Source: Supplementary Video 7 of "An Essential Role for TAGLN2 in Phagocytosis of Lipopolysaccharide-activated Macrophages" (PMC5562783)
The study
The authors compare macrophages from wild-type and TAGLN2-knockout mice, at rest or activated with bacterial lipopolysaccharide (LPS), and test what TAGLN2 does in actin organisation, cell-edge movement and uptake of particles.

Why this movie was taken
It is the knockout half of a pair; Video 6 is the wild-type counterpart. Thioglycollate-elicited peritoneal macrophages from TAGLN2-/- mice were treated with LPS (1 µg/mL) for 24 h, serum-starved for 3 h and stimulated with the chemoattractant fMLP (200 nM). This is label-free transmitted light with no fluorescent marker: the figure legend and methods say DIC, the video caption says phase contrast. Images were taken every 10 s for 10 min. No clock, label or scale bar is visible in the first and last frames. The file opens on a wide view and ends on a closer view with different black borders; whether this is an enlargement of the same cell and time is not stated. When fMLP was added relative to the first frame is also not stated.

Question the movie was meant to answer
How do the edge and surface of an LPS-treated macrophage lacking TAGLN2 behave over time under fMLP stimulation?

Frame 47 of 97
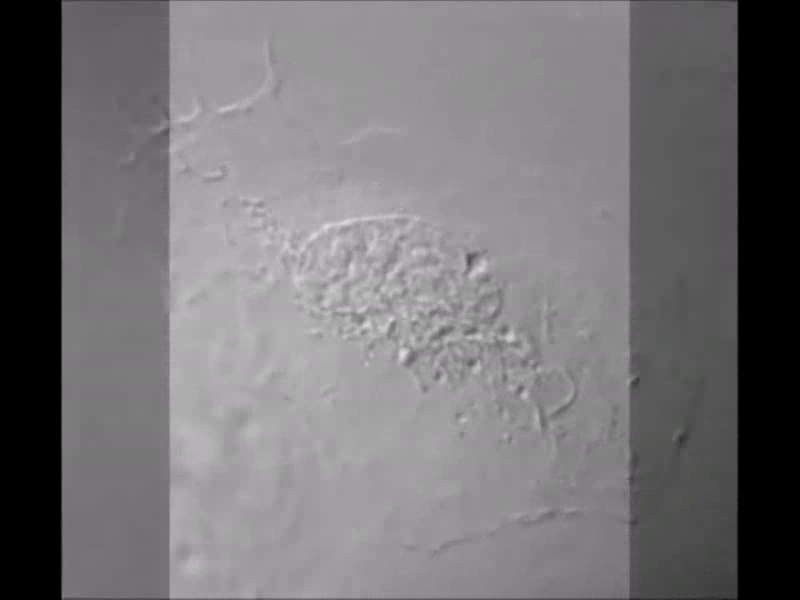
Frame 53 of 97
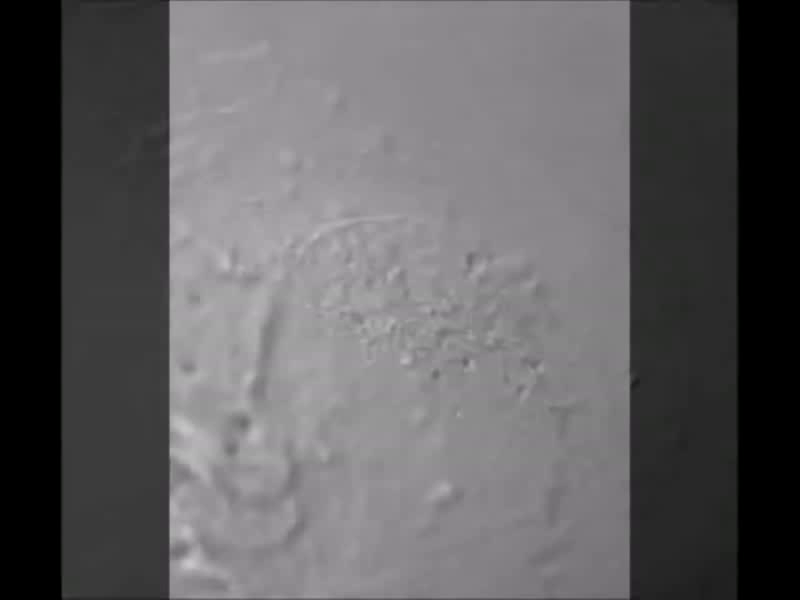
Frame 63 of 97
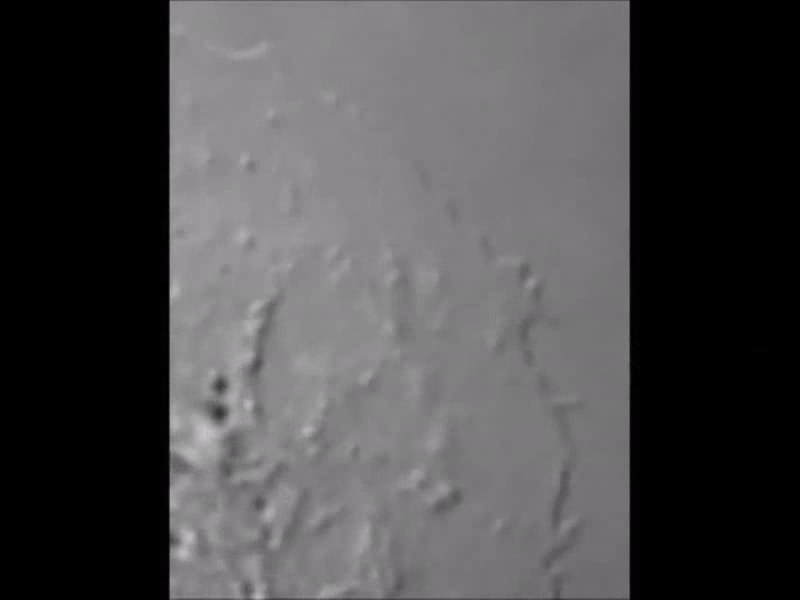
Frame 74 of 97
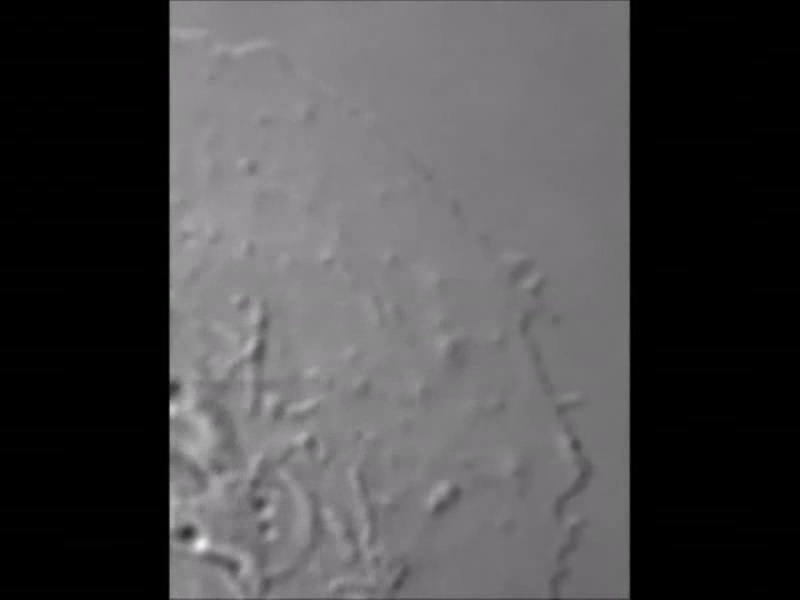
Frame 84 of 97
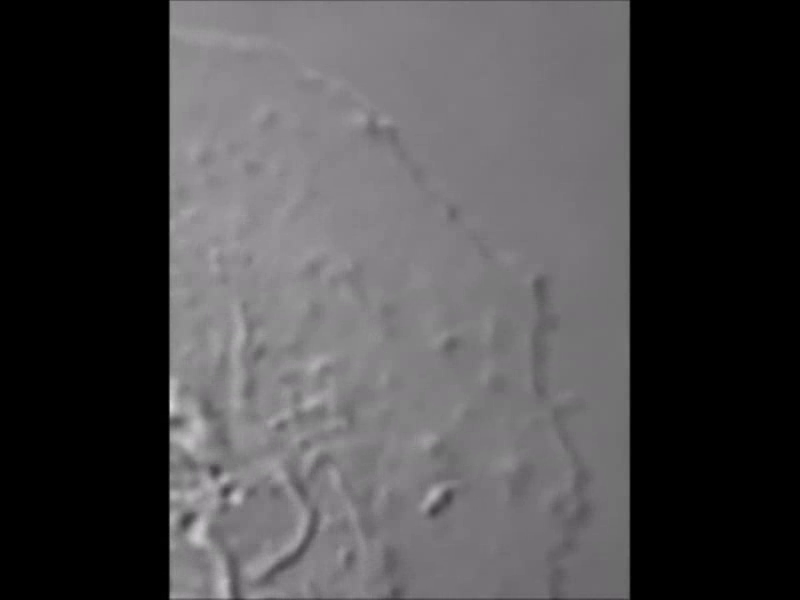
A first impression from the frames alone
Dorsal folds vanish as the distant lobe extends and return as it stalls, as if the two share one membrane store. Seen: the smooth nested folds break up at 57-63, which match whole-cell frames of about 19-25, just before and during the start of the lobe at 24-28. New long ridges and a curved fold appear at 68-74 (about 30-36), when the lobe stops advancing, and persist while it slips back. Known: in other spreading cells, folds act as a membrane reservoir and membrane tension limits protrusion. Inference: the cell may spend dorsal folds to pay for lobe area, then refold slack membrane when the lobe stalls. The notes treat the two sides as independent. A shared competition for actin or Rac activity would look similar. One lobe gives one coincidence, so this is a hypothesis.

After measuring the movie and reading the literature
Named folds do not shrink as lobe grows
In the one lobe event of this one macrophage lacking TAGLN2, the folds named by the first reader changed shape but did not trade against growth of the lobe on the other flank, because new folds appeared there while the lobe was still advancing.

The first reader proposed that a macrophage spends folds of its upper surface to pay for a lobe on its other flank, then refolds membrane when the lobe stalls. The decisive tests, several lobe cycles and a membrane or tension probe, cannot be run: there is one lobe event in one knockout cell. What can be tested is whether the coincidence is there.

The alignment is sound. The close view is the same cell and time enlarged, 38 file frames later, so folds and lobe can be measured together in the whole-cell view.

The lobe moves slowly from frame 20, surges at 24-31 and its tip slips back slightly after 33. The inner of two nested folds does break up at about 19-25. But the group does not vanish. Relief falls from 7.9 to 5.35 before the lobe moves, while the file fades in and detail blurs, then only to 4.85; erasing the folds would have given 0.66. The outer wall looks continuous through the advance in kymographs, although the automatic trough jumped to a neighbouring feature in three frames. The 'smooth' starting frames 53-57 also lie inside a cross-fade.

The return runs the wrong way. New ridges rise from 2.2 to 3.6 between frames 25 and 31, during the fastest growth. Relief of the named folds and lobe radius rise together, also after adjusting for focus. Later a ring fold disperses when Figure 4b shows a nearly unchanged lobe. In one wild-type cell a large left lobe advances with opposite-flank relief steady.

Some measurements go against a simple 'no relation'. The upper-right lamella, the filopodial area and the distal lamella lose relief as the lobe grows, and focus proxies do not explain it. A fold at the lobe's base loses over a third of its relief between frames 24 and 25, as the lobe surges, with the nuclear region unchanged. It might unfold into the lobe, collapse, or close as a cup. With one event and no label, cause is untested.

The simplest account of the named folds is ordinary ruffle turnover plus a change of focus. Circular dorsal ruffles are known to expand and collapse as actin fronts, and wrinkles as membrane reservoirs have been reported in spreading neutrophils and epithelial cells. In the text passages and Figures 3, 4 and S3 of the source paper I found no comparison of folds with lobes. The claim as written fails here; a general membrane store does not stand or fall on this one movie.

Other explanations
1. Cell-wide membrane store (about 10%). For: the lamellar and filopodial areas fall with lobe growth after focus adjustment; an order-of-magnitude area estimate does not exclude it. Against: the folds actually named rise with the lobe; ring dispersal without lobe growth; opposite-flank relief steady in the wild-type cell.
2. Fold at the lobe's own base unfolds into the lobe (about 10%). For: relief 4.3 to 2.7 between frames 24 and 25 with nuclear relief unchanged (6.76, 6.75), as the side edge goes 88 to 103 px; rate correlation -0.79 at lag -1 and -0.73 at lag 0. Against: one event, lag not resolved; a collapsing ruffle or closing cup looks the same. Figure S3 shows few macropinosomes in LPS-treated knockout cells (about 5 per cell), which weighs weakly against a cup.
3. Competition for actin or Rac (about 5%). It predicts the same opposition across flanks, not seen for the named folds; not testable without a label.
4. Pure focus or display artefact (about 10%). For: blur and fade coincide with the loss; the bead at zoom (447, 500) changes polarity between 59 and 79, though it may have rotated. Against: individual folds change shape, and the sharper frame 12 already shows nested loops.

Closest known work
PMC5575107 (opened, passages), the nearest: neutrophils lose surface wrinkles on spreading and in phagocytosis, offered as the membrane reservoir. Same idea; differs in cell, in using diffusion measurements, and in wrinkles too fine for light microscopy.
PMC3728925 (opened, passages): spreading epithelial cells smooth out membrane reservoirs as tension rises; whole-cell spreading, not one lobe against one set of folds.
PMC4900667 (opened, passages): protrusion raises membrane tension and inhibits distant protrusion in neutrophils; no dorsal folds measured in the passages read.
PMC5481797 (opened, passages): circular dorsal ruffles expand, contract and collapse as actin fronts; resembles the ring fold here.
PMC8042924 (abstract only): Rac1 activation can generate dorsal ruffles.
Left as new: nothing established; only an untested one-event coincidence at the lobe base.

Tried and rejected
The first registration script returned nothing and was rerun faster. Automatic edge finding failed on the faint early edge, so lobe radii were read from kymographs. The first wild-type edge tracker locked onto the border (constant 322); its replacement saturates near x = 113. The bead was a poor focus standard because its polarity changes. Rate correlations for the named folds at lag 0 were nested 0.20, all folds 0.31, ridges 0.51; nested reached -0.33 at lag -4; the nuclear region itself gave -0.46 at lag 0 and the bead -0.43, so rate correlations of that size are not informative. The tile map includes border tiles and its totals (801 to 831) are not used as evidence.

